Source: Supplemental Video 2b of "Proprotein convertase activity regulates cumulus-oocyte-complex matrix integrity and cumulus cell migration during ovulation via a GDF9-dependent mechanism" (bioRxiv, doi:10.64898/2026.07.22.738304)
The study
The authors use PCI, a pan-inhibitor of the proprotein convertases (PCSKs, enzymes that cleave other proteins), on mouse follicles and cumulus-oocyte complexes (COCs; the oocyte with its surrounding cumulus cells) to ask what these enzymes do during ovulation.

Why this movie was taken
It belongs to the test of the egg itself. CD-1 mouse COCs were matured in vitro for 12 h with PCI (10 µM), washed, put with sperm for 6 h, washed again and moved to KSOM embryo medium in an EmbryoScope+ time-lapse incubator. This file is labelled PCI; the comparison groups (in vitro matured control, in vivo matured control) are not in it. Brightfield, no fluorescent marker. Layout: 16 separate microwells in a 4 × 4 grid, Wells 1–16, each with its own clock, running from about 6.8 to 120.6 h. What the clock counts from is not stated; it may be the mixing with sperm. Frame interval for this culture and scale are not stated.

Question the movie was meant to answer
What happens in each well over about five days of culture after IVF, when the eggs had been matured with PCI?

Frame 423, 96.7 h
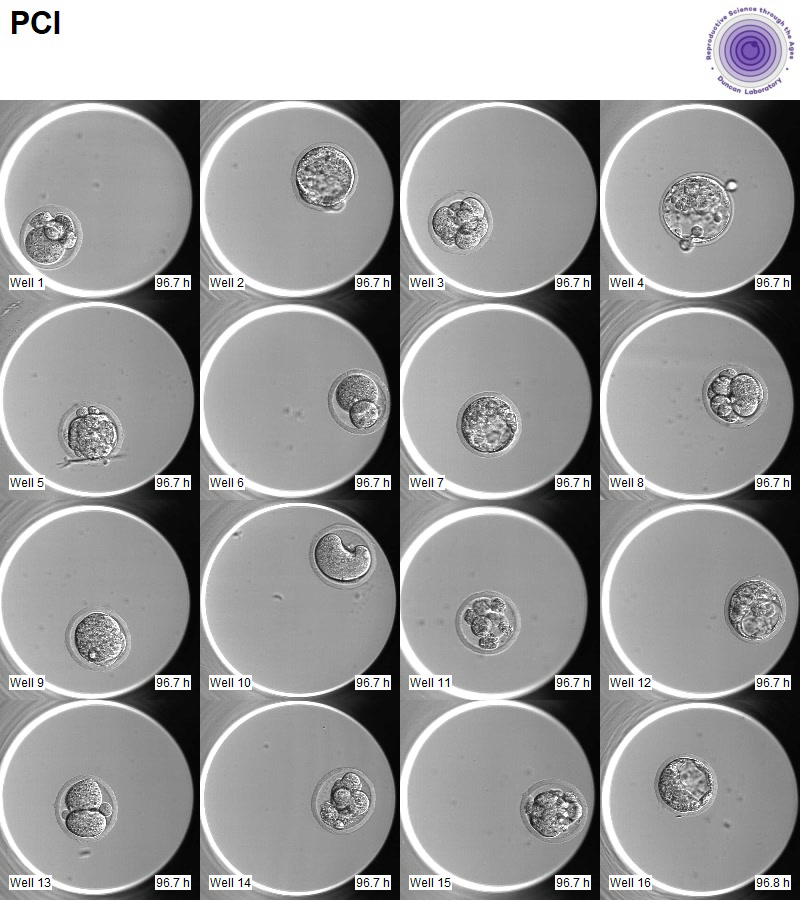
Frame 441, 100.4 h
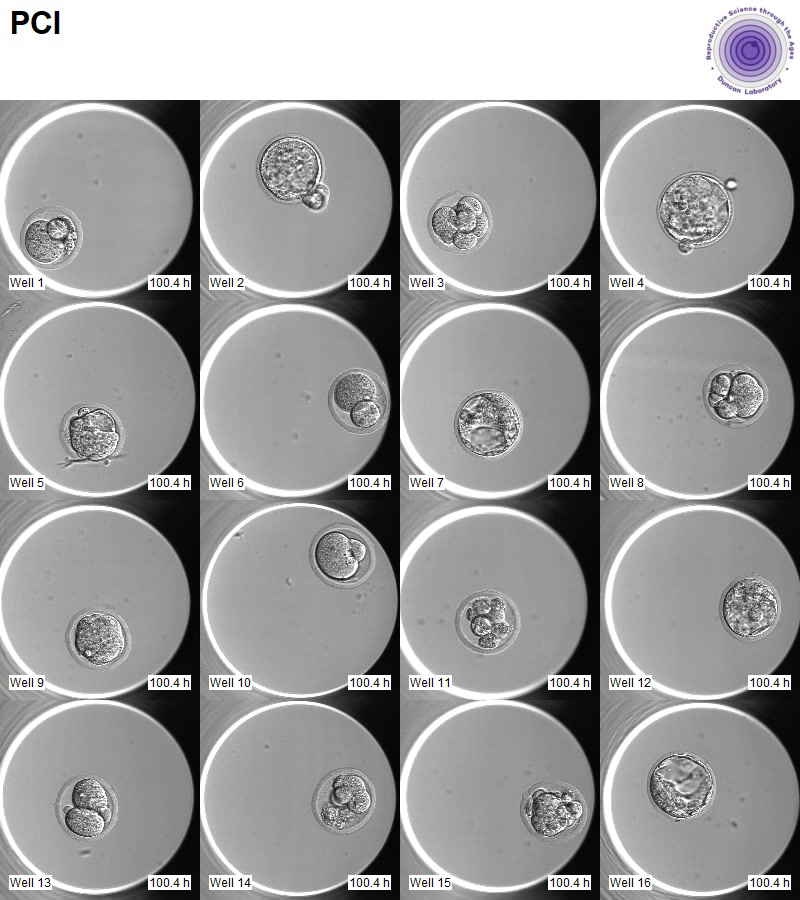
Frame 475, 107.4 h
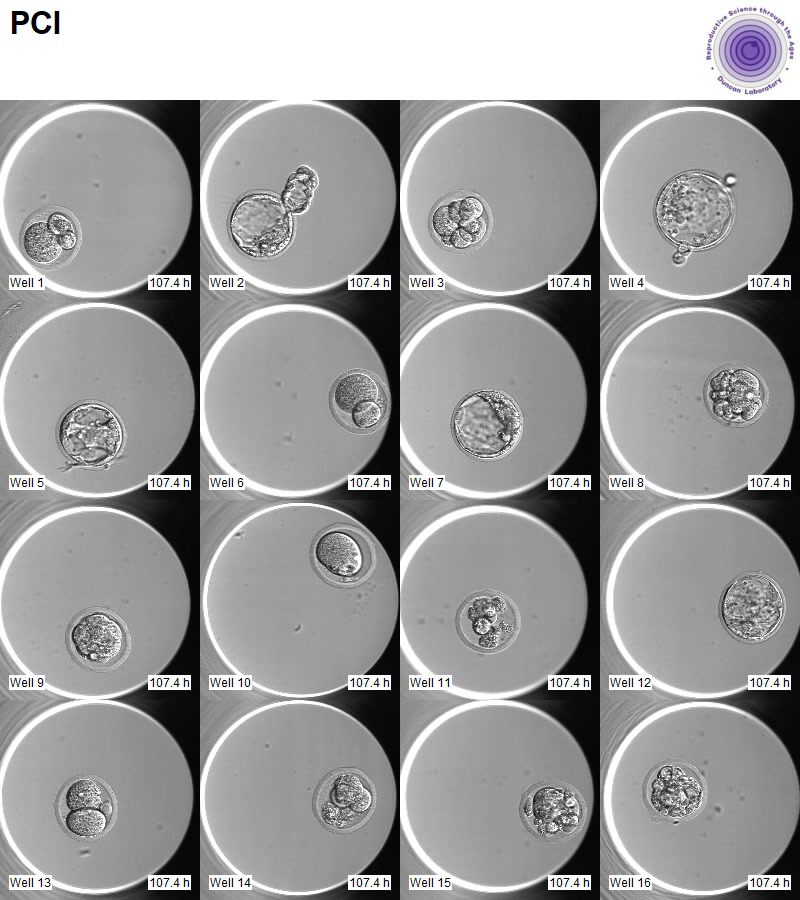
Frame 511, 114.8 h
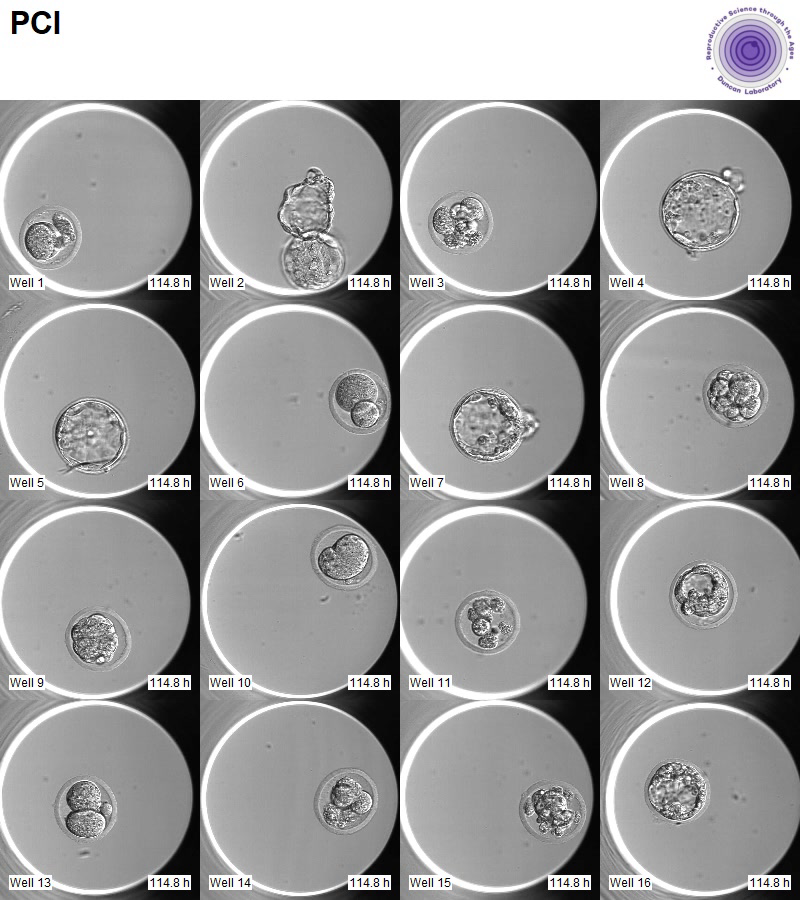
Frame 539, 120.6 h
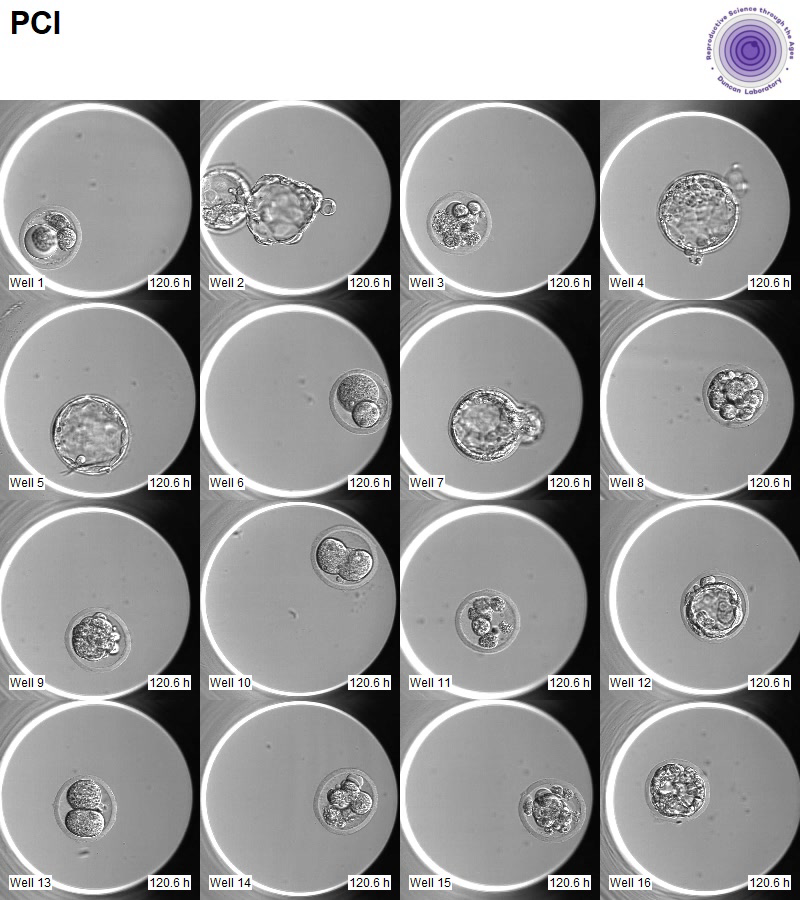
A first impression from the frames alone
One blastocyst deflates about every 5 h, like a hydraulic relaxation oscillator. Seen: Well 12 reaches peaks followed by recoil or collapse at about 98.3, 104.5, 109.6, 114.2 and 119.6 h, so the gaps are roughly 6, 5, 4.6 and 5.4 h. It refills each time, and the last two collapses leave a wide gap beneath the zona. Known: mouse blastocysts can collapse and re-expand. Inference: near-constant pumping may fill the cavity until trophectoderm tension opens a junction at a threshold, after which the junction reseals. The near-regular spacing and the growing depth are the unusual part. Alternatives are dividing trophectoderm cells that loosen junctions, or active contraction. There are only five events, their times come from the notes, and the regularity could be chance.

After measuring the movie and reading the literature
Blastocyst refills and collapses, but not every 5 hours
One mouse blastocyst really does fill and suddenly deflate again and again, but the apparent 5-hour rhythm came from leaving out collapses, and sudden collapse was also seen by eye in 14 of 22 control blastocysts in the paper's two other IVF movies.

The cause of these collapses cannot be tested in this movie: nothing marks junctions, myosin, divisions or pressure. What follows concerns timing, size and repetition.

Well 12 holds a blastocyst that fills slowly and deflates within one frame, about 0.2 h, six clear times. The embryo pulls away from the zona while the zona, no longer stretched, narrows in the same frame. No disturbance was shared across wells, so focus, rolling or dish handling do not explain it.

The 5 h rhythm rests on omission. The reader's list leaves out one of the six large collapses, at 112.7 h between frames 500 and 501, and two smaller drops. The large events are 6.1, 4.8, 3.2, 1.5 and 5.6 h apart, a coefficient of variation of 0.44 instead of 0.13. Random times with a one-hour refractory period are as even in 20% of trials, and in 53% with all eight events; against fully random times p is 0.052 and 0.09. With so few gaps this cannot exclude a loose regularity.

A fixed size threshold also fits badly. One of the two deepest collapses came 1.5 h after a partial one, from about 3390 px, whereas other cycles passed 4000 px. Depth is 15-21% in the first four large events and about 35% in the last two, but depends on the segmentation threshold.

It is not special to this embryo or to PCI. Sudden shrinkage is clear by eye in 6 of 6 PCI blastocysts, 4 of 6 in vitro matured controls and at least 10 of 16 in vivo matured controls. With a stricter detector the median coefficient of variation is 0.46-0.56 in each group, and drop size does not predict the next wait (n=67). Two results lean the other way: these values are below the 1 expected of memoryless events, so a refill or refractory time is likely, and one in vivo control well gave gaps of 4.7-5.1 h, though omitted drops were then found in it.

The simplest account is known collapse and re-expansion: pumping fills the cavity, the trophectoderm leaks, reseals and refills. The leak is inferred. Whether PCI changes the rate was not tested.

The source paper does not mention collapse; Supplemental Fig 2 plots stage percentages only and Fig 1 has no embryos. A mouse time-lapse paper shows collapse within 5 min and re-expansion, and cites a 2003 study of contractions in mouse blastocysts (PMC5383253). The finding is ordinary; its distinctive claim came from missed events.

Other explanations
(1) Fixed-threshold relaxation oscillator: for, saw-tooth shape, non-memoryless gaps; against, in 1 of 6 large events a collapse came 1.5 h after the previous one from 3389 px, when other cycles passed 4000 px, and a fixed threshold predicts that deep drops are followed by long waits, not found. A noisy or temporarily lowered threshold is not excluded. Fixed threshold as stated: 0.07. (2) Trophectoderm division or death opening a junction: not testable in brightfield; could be the trigger within the best explanation. (3) Active contraction: not testable at 12 min per frame. (4) Rolling, focus or dish movement: the embryo does move in the well around frames 501-509, but zona and embryo shrink together and no shared disturbance was found; 0.02. (5) PCI needed: against, 14 of 22 controls collapse; a PCI effect on frequency was not tested.

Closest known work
Nearest opened: PMC5383253, mouse blastocysts in KSOM by time-lapse: a hatching blastocyst expanded, collapsed 5 min later and re-expanded about 24 min after that; attributes collapse to trophectoderm rupture and leakage; says collapse inside the zona was investigated before and cites Niimura 2003, "Time-lapse videomicrographic analyses of contractions in mouse blastocysts". Same event and species; that figure shows the part outside the zona, and no period is given in the passages read. PMC10546075 (opened): review of human spontaneous collapse, with re-expansion and repeated events; cites Niimura's weak contractions (<20% volume) and Togashi 2015 on frequent collapses of mouse blastocysts. PMC6993166 (opened): human contractions, fluid leaving through weak tight junctions. PMC4491087 (Togashi 2015): tried, not in the open collection. PMC8096435 (opened): 50-120 s contractions, different process. PMC6912163, PMC5911372 (opened): no passage on collapse. From memory only, not found by search: hydraulic control of embryo size and hydraulically gated oscillations, which may already contain the proposed oscillator. Left as new: only the unproven 112.7/114.2 h pair.

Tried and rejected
Loose segmentation followed the zona, not the embryo; stricter convex hulls used for depth vary with threshold. The first pooled detector (n=182 gaps, rho -0.07 and -0.09; CVs 0.75-0.89) contained segmentation jumps in hatching and wall wells and was replaced by a stricter one (n=67, rho 0.07 and 0.11; CVs 0.46-0.56). Even that keeps the frame-424 wall artefact and drops frame 439 in Well 12, and misses events in hatching wells. Looked for collapses shared across wells: none. Well 7 of the in vivo file looked regular (CV 0.04) until omitted drops were viewed. Not tested: collapse rate PCI versus control, divisions, junctions, ouabain.

